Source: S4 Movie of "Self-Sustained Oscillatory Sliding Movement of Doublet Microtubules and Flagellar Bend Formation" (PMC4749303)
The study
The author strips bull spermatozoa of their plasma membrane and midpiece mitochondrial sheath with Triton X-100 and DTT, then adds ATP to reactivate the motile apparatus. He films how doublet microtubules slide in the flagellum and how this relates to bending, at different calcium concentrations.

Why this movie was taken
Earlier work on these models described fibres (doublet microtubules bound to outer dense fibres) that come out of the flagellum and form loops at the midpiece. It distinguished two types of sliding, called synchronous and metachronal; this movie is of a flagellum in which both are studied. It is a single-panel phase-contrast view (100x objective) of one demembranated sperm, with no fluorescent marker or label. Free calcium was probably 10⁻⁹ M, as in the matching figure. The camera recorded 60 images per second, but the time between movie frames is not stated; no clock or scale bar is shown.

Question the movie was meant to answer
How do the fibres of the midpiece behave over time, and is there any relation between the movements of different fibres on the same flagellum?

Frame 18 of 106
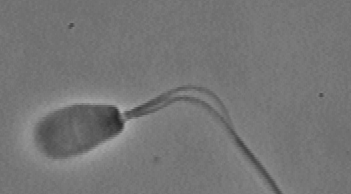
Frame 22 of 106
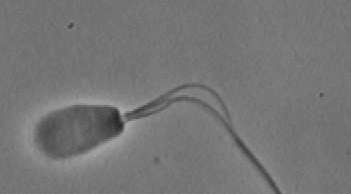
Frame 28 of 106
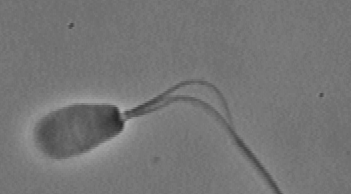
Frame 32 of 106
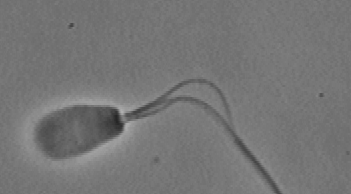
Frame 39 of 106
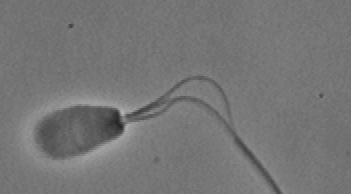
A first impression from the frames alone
Basal bending follows the small concave loop, not the large convex loop. Seen: the head and proximal midpiece tilt toward the concave side when the concave group bows (18-22, 28-50), tilt back when it retracts (22-28, 97-106), and show no comparable reversal while the larger loop plateaus and begins to shrink. Established: sliding can become bending where fibres are anchored at the base. Inference: the concave group may transmit force to the head while the convex group stores its displacement as a buckle. The reverse causation, basal bending bowing the concave strand, also fits.

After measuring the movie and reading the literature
Sperm head tilts as the small loop bows
In one stripped bull sperm, filmed for one cycle, the head rocks by about five degrees more closely in step with a small fibre loop at the tail base than with a larger loop on the other side, but the movie cannot show which drives which.

The tests that would decide cause, cutting a fibre or following a free head for many cycles, cannot be done on this movie. What follows rests on one cell and one cycle, and 0 of 4 other movies clearly repeat it.

The demembranated sperm has a long fibre loop on the convex side and a short strand on the concave side of the tail base. The head rocks by 4.8 degrees against 0.15 degree of noise, with dust specks still. It turns convex to frame 13, concave to 22, convex to 28, slowly concave to 73, then back. The flagellum beyond the loops hardly moves.

From frame 18 the short strand's bow follows the head closely (r 0.98), and 3 of 4 turning points match. The long loop peaks at frame 47, 26 frames before head and bow, and shortens by 12 pixels while the head carries on concave. Over 11 intervals the head's direction agrees with the short strand in 8 and with the long loop in 6. The preference is therefore real in this cell but not exclusive: the long loop keeps a partial correlation of 0.49 with head rate (n=18), and the head turns convex as it extends in frames 7-13 and 101-106.

Direction is untested. In frames 13-18 the head turns 0.9 degree before the strand bows, and overall the head is 0.1-1.5 frames ahead. That counts against the strand pushing first, though a taut strand could hide early sliding. A strand merely carried by the head should bow about 1.6 pixels, not 6.7, which argues for sliding as well (simple beam estimate). One linked basal deformation is the best reading, as inference.

Controls are weak. Heads in S1-S3 are still, including S1 with a large cycling convex loop, but may be stuck. In S5 the head rocks with the beat, relating to the strand gap weakly and with a sign that depends on position. Fig 1B shows no obvious tilt with a small-type loop alone.

The source paper plots both loops, apparently for this flagellum, in Fig 3D and reports their alternation, not head angle. Fig 3D's small loop is highest slightly earlier than my bow, within a plateau. Basal sliding of about 300 nm coupled to head kinking in bovine sperm is published (PMC8217517). What is left is a modest example with two separated loops to compare.

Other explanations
1) Concave strand drives the head, convex loop merely stores slack (first reader): 15%. For: bow exceeds the passive estimate; head ignores convex retraction in f47-73. Against: head moves first at f13-18 and is not behind overall; partial 0.49 with the convex loop. A taut strand could hide early sliding.
2) Head or basal tilt driven by sliding elsewhere bows the strand passively: 15%. For: slight head lead; all strands at x=130-160 move with the head. Against: the estimate gives only about a quarter of the bow.
3) Antagonism of both fibres sets the head: 9%. For: head goes convex as the convex loop starts (f1-13, f101-106); partial 0.49. Against: f47-73, f22-28 (convex growth rate unchanged).
4) Drift, focus or interlace artefact: under 1%; signal about 30 times noise.

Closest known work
PMC8217517 (passages opened), the nearest: in bovine sperm about 300 nm of basal sliding is passed to the head-tail junction and the head kinks with the beat (about 45 deg); it cites earlier kinking in live and reactivated bull sperm. Same: sub-micrometre basal sliding coupled to head tilt. Left as new: only the frame-by-frame comparison of head tilt with two separated fibre loops, in one cell.
PMC4749303 (opened, the source): alternation of the two slidings; head tilt not analysed.
PMC6249098 (not opened, abstract opening only): side-to-side switching of active sliding.

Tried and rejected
First path tracing of the concave strand jumped to the upper strand and was discarded; redone with a forbidden zone. Strand gap at x=150 fails as a loop measure in f6-35 (level r -0.07 with head) because the upper strand also moves; this counts against a simple gap-tilt link early on. Concave excess length tracks head rate less well (r 0.51-0.62) than bow does. Convex loop not resolved before f10. S5 gaps were unresolved in 7-45 of 82 frames over the basal positions used, so its weak correlation is not strong evidence of absence.

